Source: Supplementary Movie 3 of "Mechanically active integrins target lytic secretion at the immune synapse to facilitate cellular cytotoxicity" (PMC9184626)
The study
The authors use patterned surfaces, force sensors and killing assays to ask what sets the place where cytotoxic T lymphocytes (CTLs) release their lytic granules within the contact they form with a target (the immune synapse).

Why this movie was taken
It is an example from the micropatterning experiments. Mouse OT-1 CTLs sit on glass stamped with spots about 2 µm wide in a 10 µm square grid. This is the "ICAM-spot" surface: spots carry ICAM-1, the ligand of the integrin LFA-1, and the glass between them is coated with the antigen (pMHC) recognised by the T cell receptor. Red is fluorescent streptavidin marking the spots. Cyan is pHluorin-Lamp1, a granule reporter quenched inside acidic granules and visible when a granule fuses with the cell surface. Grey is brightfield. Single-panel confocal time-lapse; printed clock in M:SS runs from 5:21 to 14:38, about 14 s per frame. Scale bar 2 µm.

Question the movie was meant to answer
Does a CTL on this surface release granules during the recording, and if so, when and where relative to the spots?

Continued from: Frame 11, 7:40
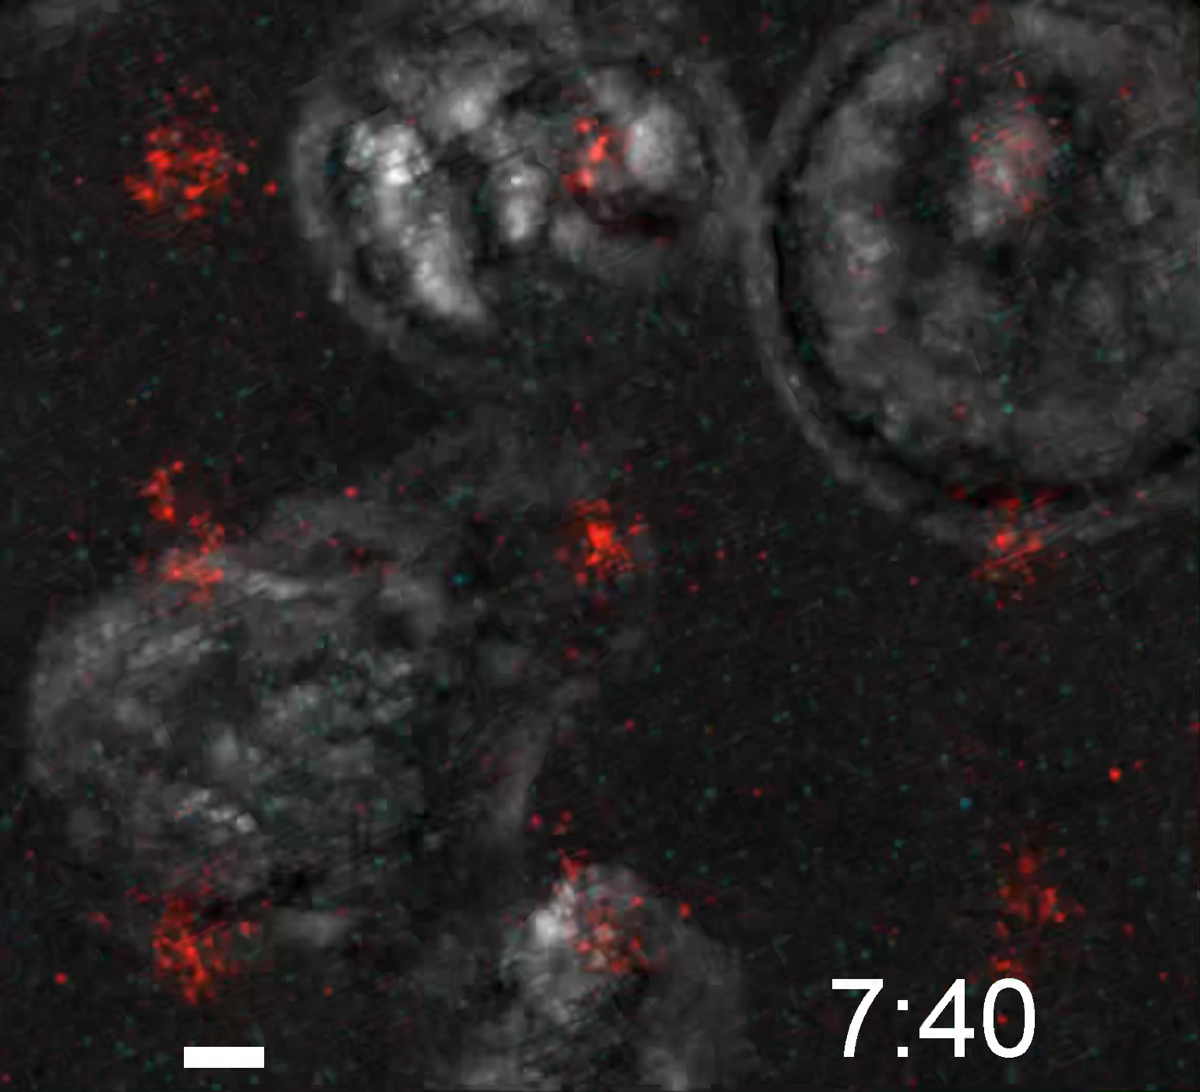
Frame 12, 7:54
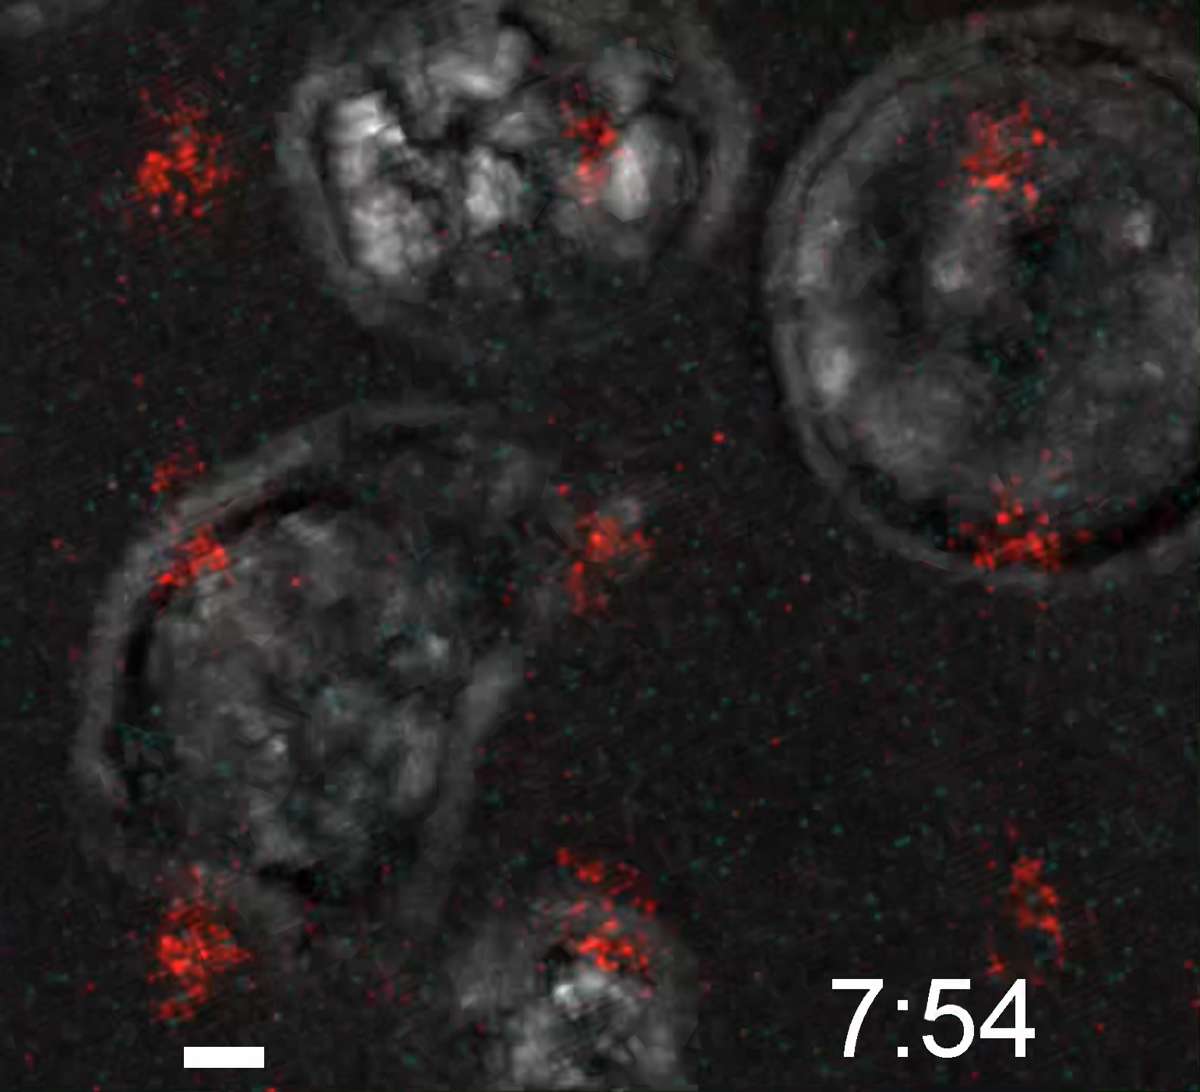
The left CTL follows through on the direction its veil took at 7:40, transferring its footprint between ICAM-1 islands. Its far side draws in by 1-2 µm, and the ICAM-1 spot at its lower end is left at or just outside its margin. Meanwhile the leading lobe reaches the previously empty spot, and a smooth rim now encloses the spot on its upper side. Actin-driven protrusion at one edge with contraction at the other would explain this, and LFA-1 may be capturing the new spot, though integrin binding is unseen.

The upper-right CTL advances its rim about 1 µm past the lower spot, so its footprint now covers two ICAM-1 islands, and a narrow gap opens between it and the upper CTL, which keeps its own spot.

The central CTL continues to withdraw: its coarse organelles shift 1-2 µm away from the spot, which is left at the cell's edge, supporting a transient hold.

pHluorin-Lamp1 remains scattered speckle, so even the CTL covering two ICAM-1 spots shows no detectable fusion.

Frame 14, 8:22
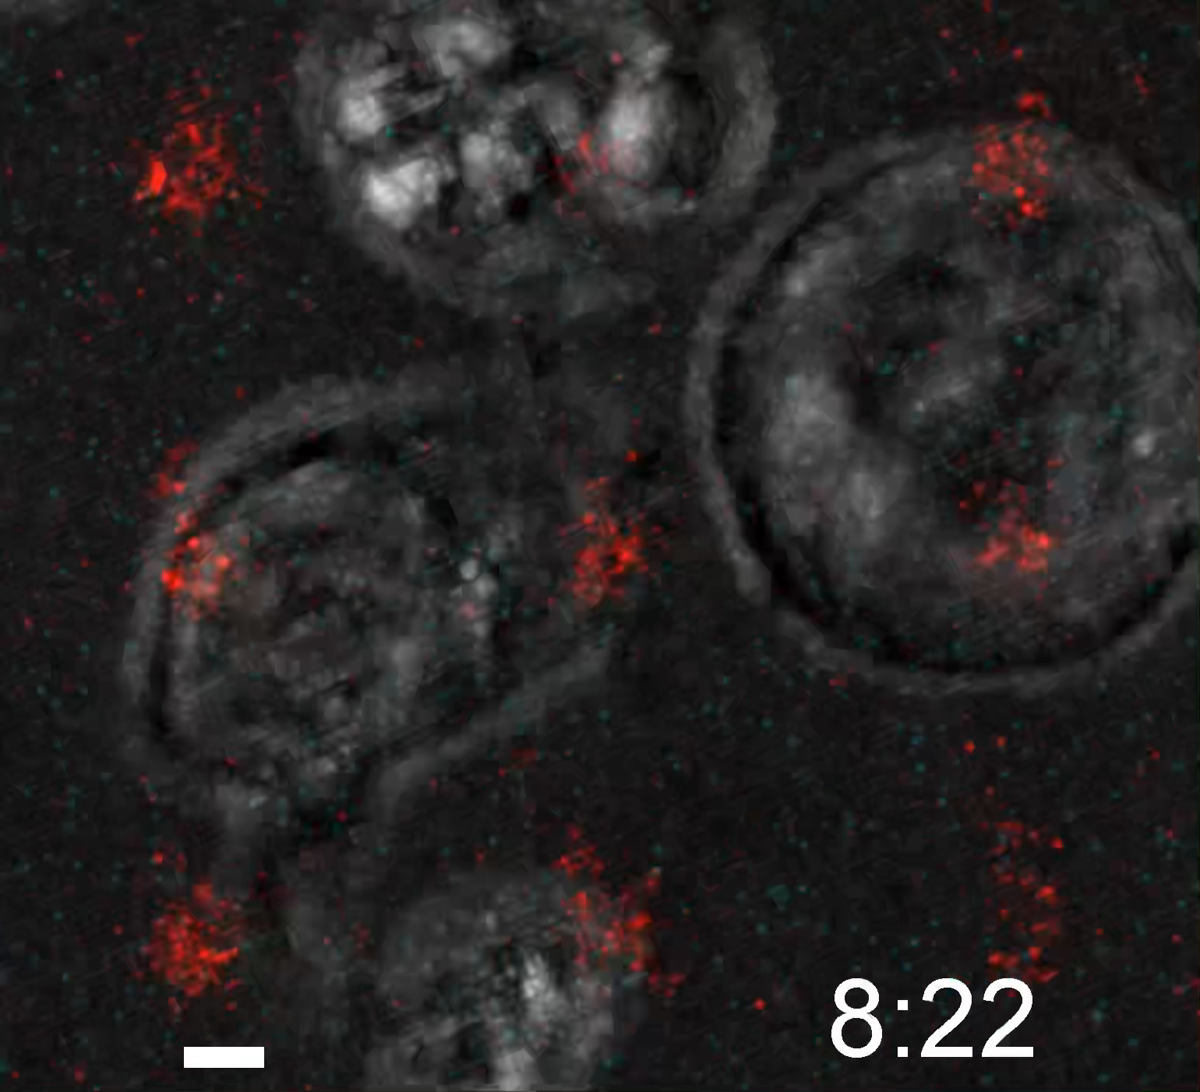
The left CTL completes the transfer it began at 7:54. Its lower end contracts about 3 µm off the ICAM-1 spot there, leaving thin strands that are probably retraction fibres. Its leading lobe broadens around the newly reached spot, while the body still overlies the upper spot on its other side. Actin-driven protrusion between two possible LFA-1 anchorages, with myosin pulling in the rear, would explain this.

The upper-right CTL moves as a nearly round body, shifting 2-3 µm in 28 s. The lower ICAM-1 spot ends up well inside its contact, while the upper one now lies at the trailing margin. Access to both spots has therefore not arrested it, which weakens any idea that more ICAM-1 contact alone fixes a synapse. The central CTL slides another 1-2 µm, keeping its spot only at its edge.

At 8:08 a tiny pHluorin-Lamp1 point appears among the upper CTL's vesicles, about 2 µm from its spot, but it is gone by 8:22. It is too small and brief to call fusion.

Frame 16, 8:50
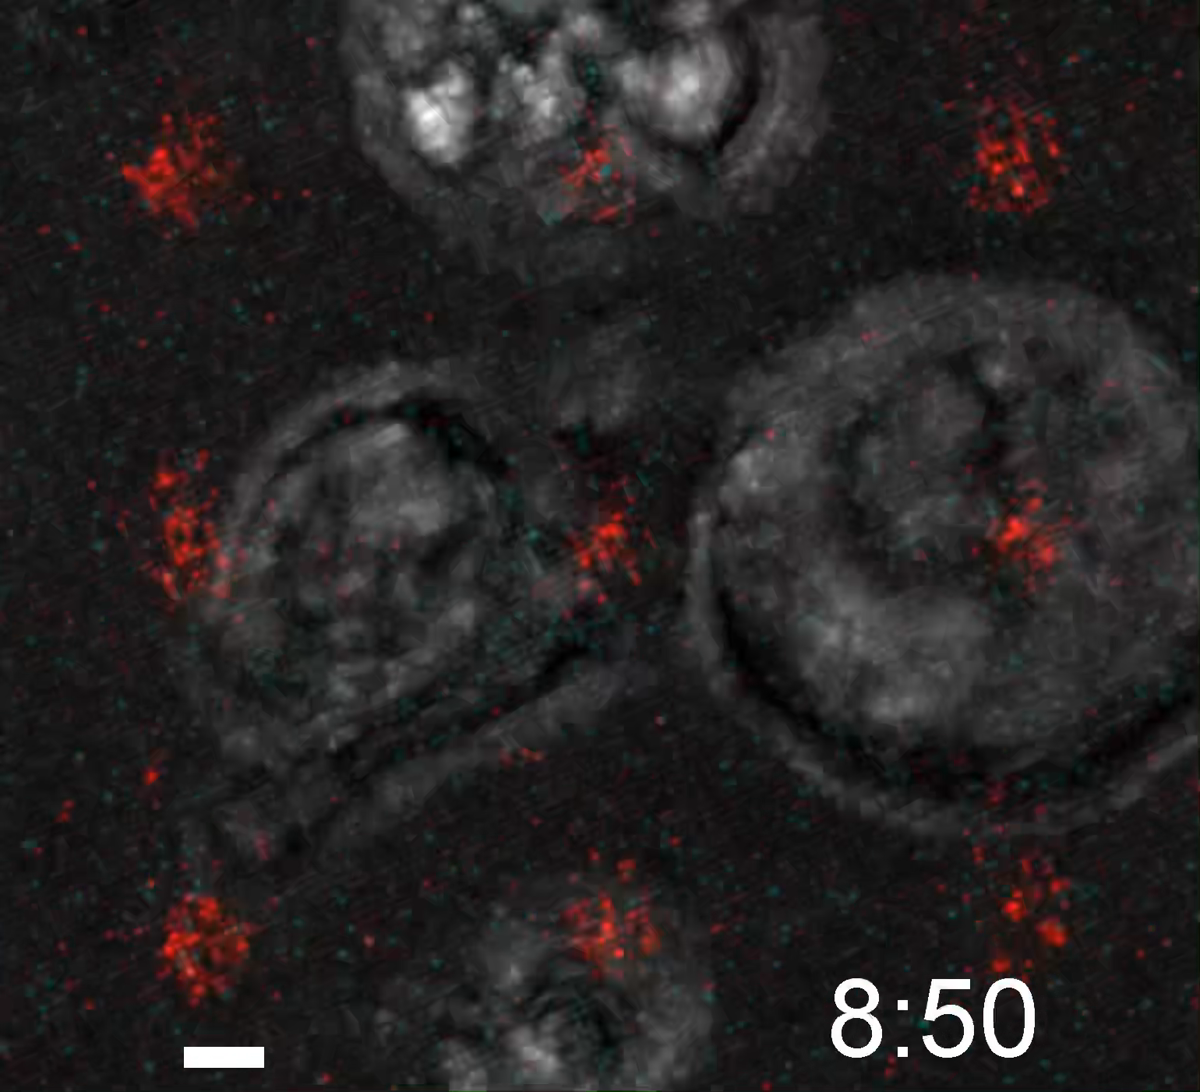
The left CTL is pulling its body toward the ICAM-1 spot under its leading lobe. Its rear rim moves in by about 2 µm, so the opposite spot goes from underneath the cell to its margin, while a straight trailing process still points toward the lower spot. Rear contraction against adhesion at the front, perhaps through LFA-1, would explain this.

At 8:36 a faint, diffuse pHluorin-Lamp1 patch appears in that lobe, 1-2 µm from the spot. By 8:50 only a few separate points remain between body and spot. This is the best candidate for granule fusion so far, but it is too weak to call secretion.

The upper-right CTL speeds up and moves 3-4 µm, mostly after 8:36. It abandons its upper spot, centres on the next and reaches toward a third, so it remains migratory. The central CTL drifts off its spot at 8:36 but covers it again by 8:50, so the withdrawal noted earlier was reversible.

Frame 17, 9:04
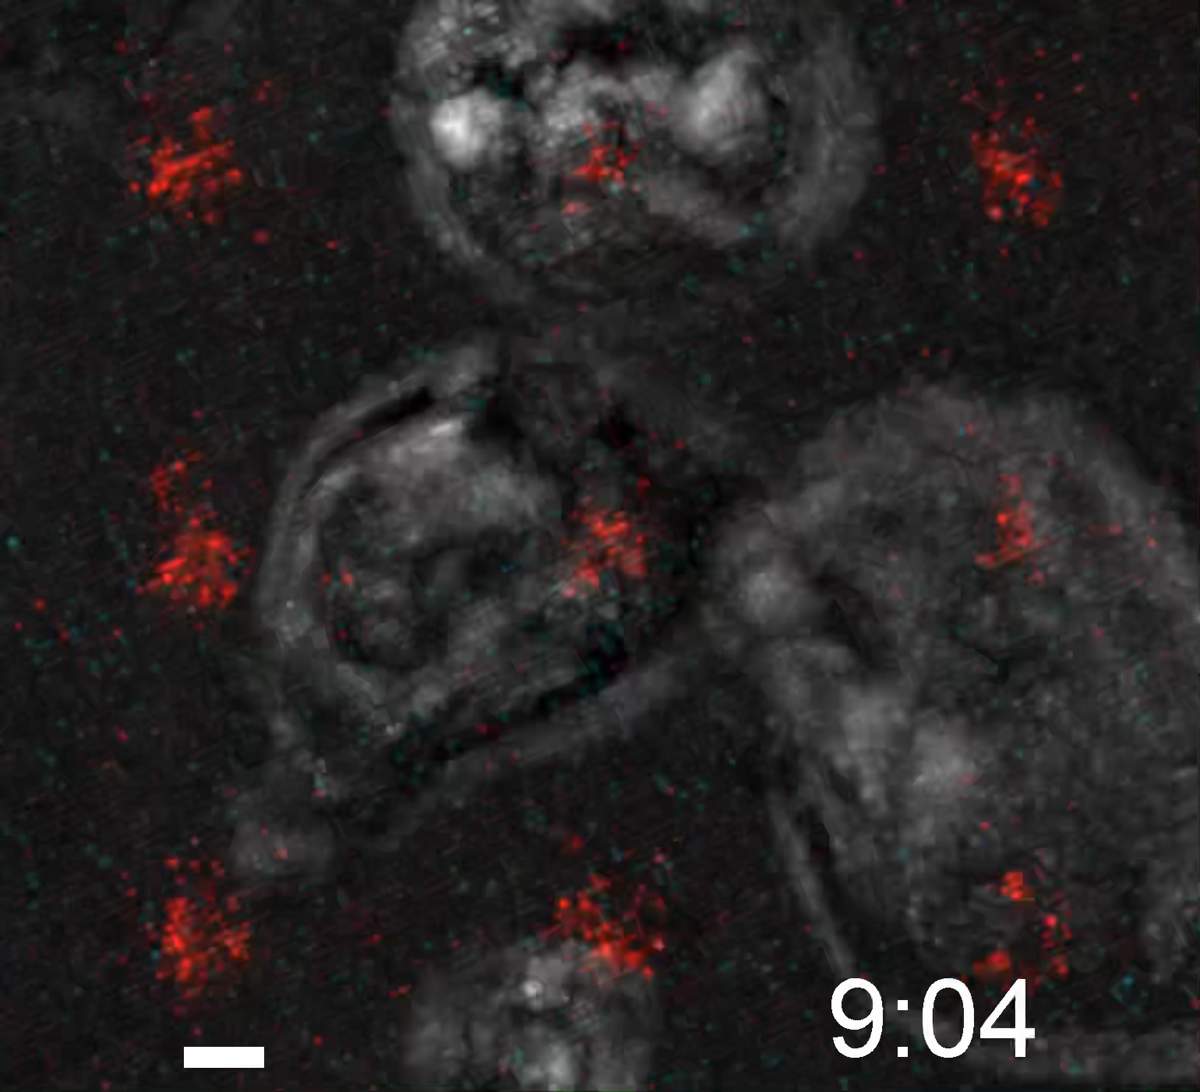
The upper-right CTL stops being a compact round body and lengthens onto the third ICAM-1 spot it was reaching for at 8:50. In 14 s its front advances about 5 µm while its rear follows by only about 3 µm. It now measures roughly 16 µm and covers two spots, its smooth, thick rim giving way to a flatter outline. Fast actin-driven spreading ahead of rear contraction would explain this, though a second cell beneath it cannot be excluded.

The left CTL completes its shift onto the middle spot: its lobe surrounds the spot and appears to meet the upper-right CTL, while its rear pulls about 1 µm clear of the old spot and a small knob remains at its tail. The central CTL slips back to its spot's edge, so its return was also brief.

pHluorin-Lamp1 is back to background in the left CTL's lobe. Its loss does not settle the 8:36 candidate, because Lamp1 can also disperse quickly after a real fusion; that signal's faintness is the stronger reason for doubt. Faint specks in the spreading CTL are no stronger than background, so wider ICAM-1 access still brings no detectable secretion.

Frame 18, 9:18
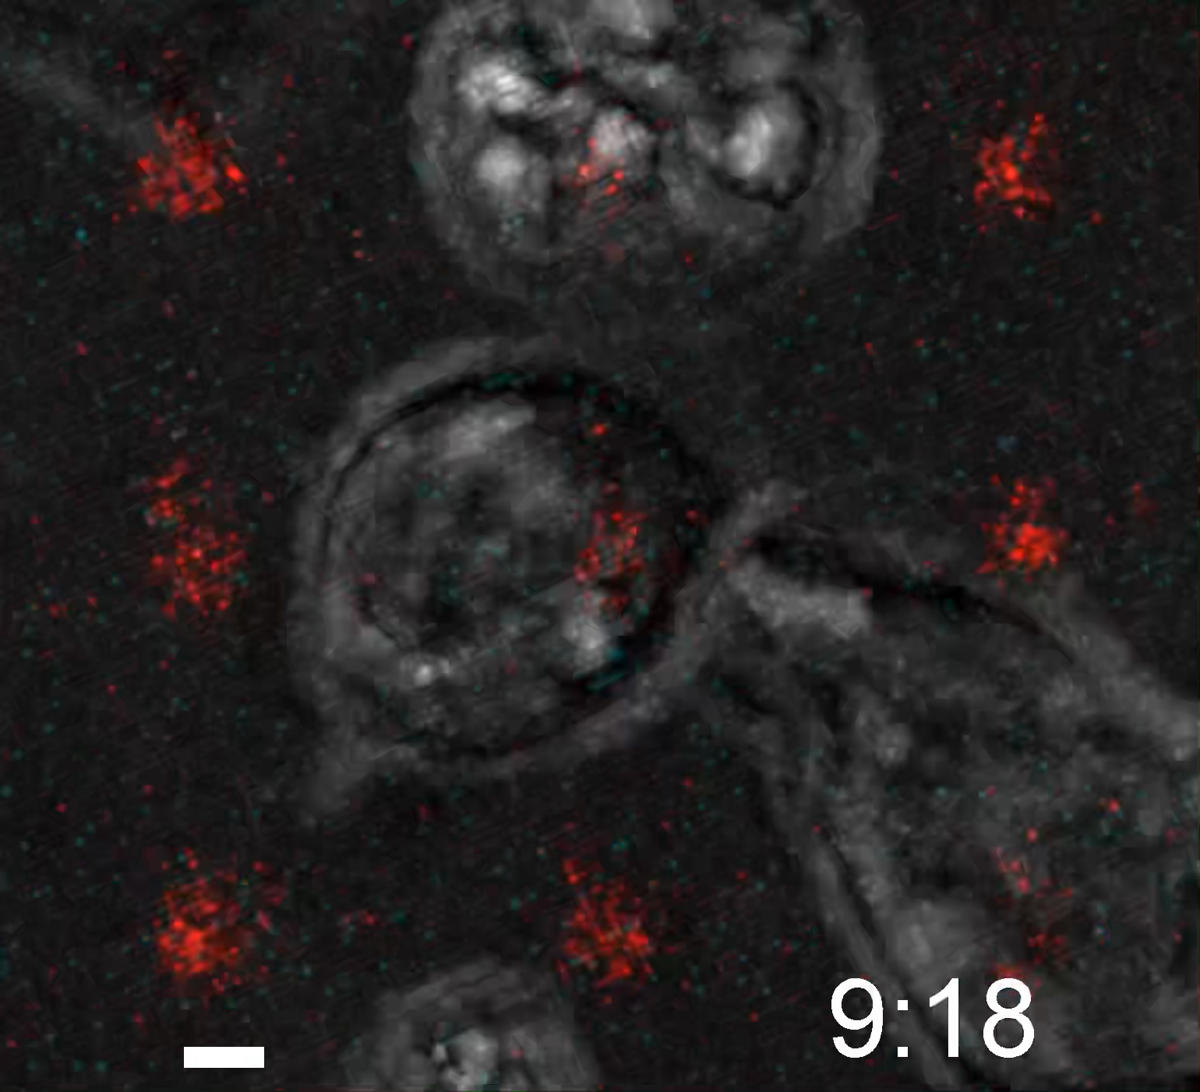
The left CTL is consolidating on the middle ICAM-1 spot of the centre column instead of continuing past it. In 14 s its angular outline rounds into a contact about 11 µm across with a smooth, continuous rim. Its rear edge and tail knob draw in by roughly 1-2 µm, while the spot stays inside the leading side. Rear contraction against an adhesive front, probably through LFA-1, would explain this, and the rounding suggests crawling is giving way to a more symmetrical contact.

A small pHluorin-Lamp1 patch appears beside a coarse organelle cluster in this cell, inside the rim and about 3 µm from the spot's centre. It is denser than nearby speckle, making it a new fusion candidate, but it is about as faint as the one at 8:36.

The upper-right CTL has moved down beside the left CTL, so I call it the right-hand CTL from here. Its two-spot spread was brief: its upper edge retracts 4-5 µm off the nearer of its two spots, the next island along the row from the left CTL's, leaving a pointed end against the left CTL and its body over the third spot. The central CTL slides clear of its spot, while the upper CTL keeps its own.

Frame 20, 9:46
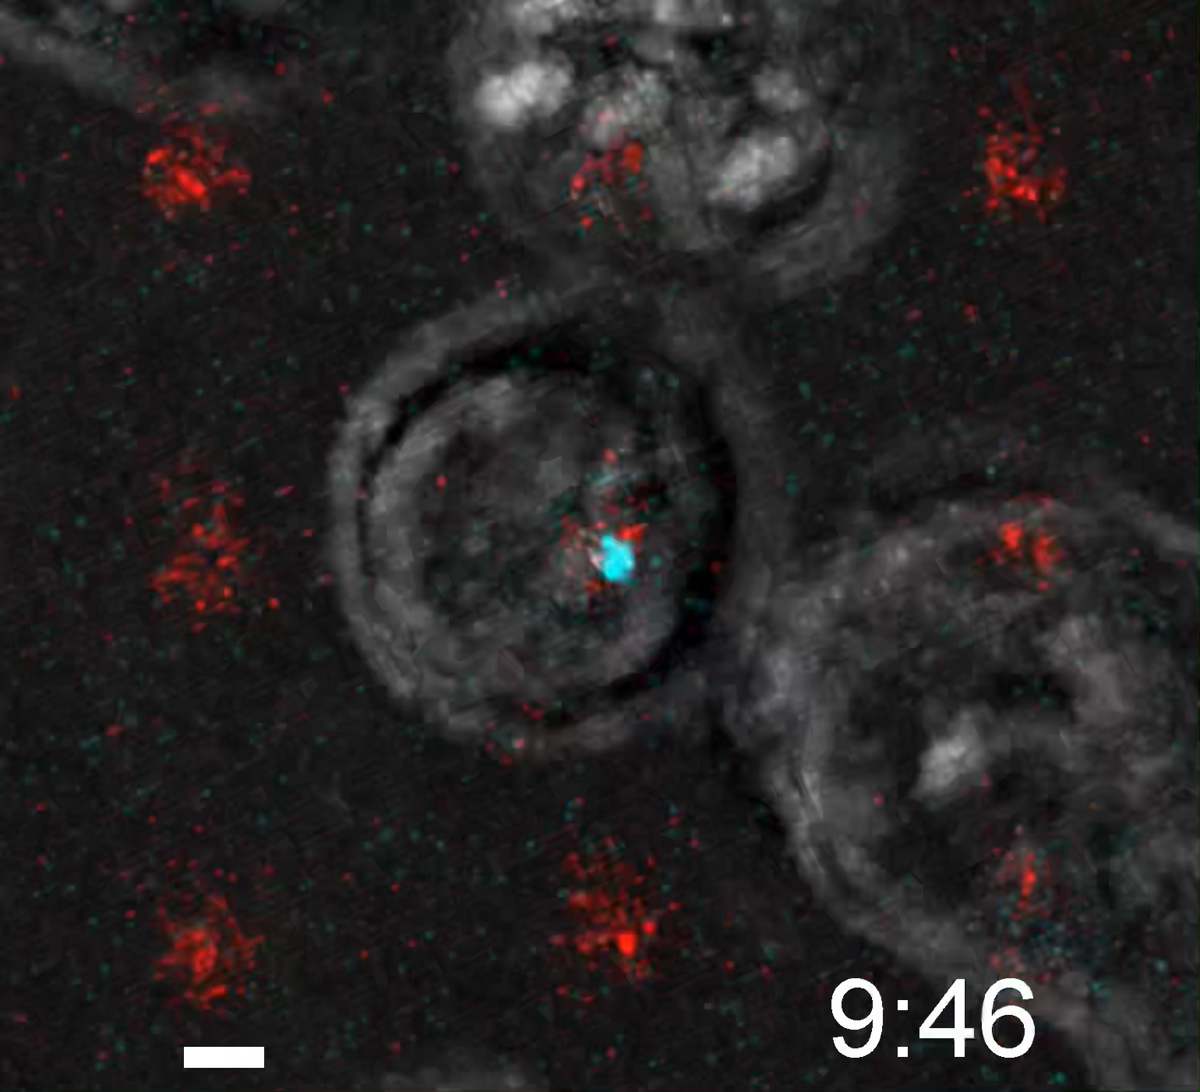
The left CTL has released lytic granule contents, the first convincing fusion in this movie, and it did so on its ICAM-1 spot. pHluorin-Lamp1 shows no patch there at 9:32, then at 9:46 marks an intense one nearly 1 µm wide. Such a jump within 14 s fits a fusion pore opening and neutralising the granule's acidic interior. Human CTL granules average about 0.3 µm [PMC4546685], so so wide a patch suggests Lamp1 already spreading in the membrane, or several granules together. The patch overlaps the spot, 0.5-0.7 µm from its middle but about 2 µm from the cell's centre, so the site follows ICAM-1 more closely than the cell's geometry. Other work finds LFA-1 binding needed alongside antigen for granule secretion on lipid bilayers [PMC8966475]. Engaged, force-bearing LFA-1 may license fusion here too, though neither integrin nor force is visible and one event could coincide by chance.

Beforehand, the cell retracted its tail knob and became rounder, shifting about 1 µm further over the spot. The 9:18 candidate was gone by 9:32 and was over ten times weaker than this signal, so it was not a comparable release.

The right-hand CTL spreads over two ICAM-1 spots and the upper CTL keeps its own, without clear release. Either ICAM-1 access alone is insufficient or these cells are not activated, or express too little reporter to tell.

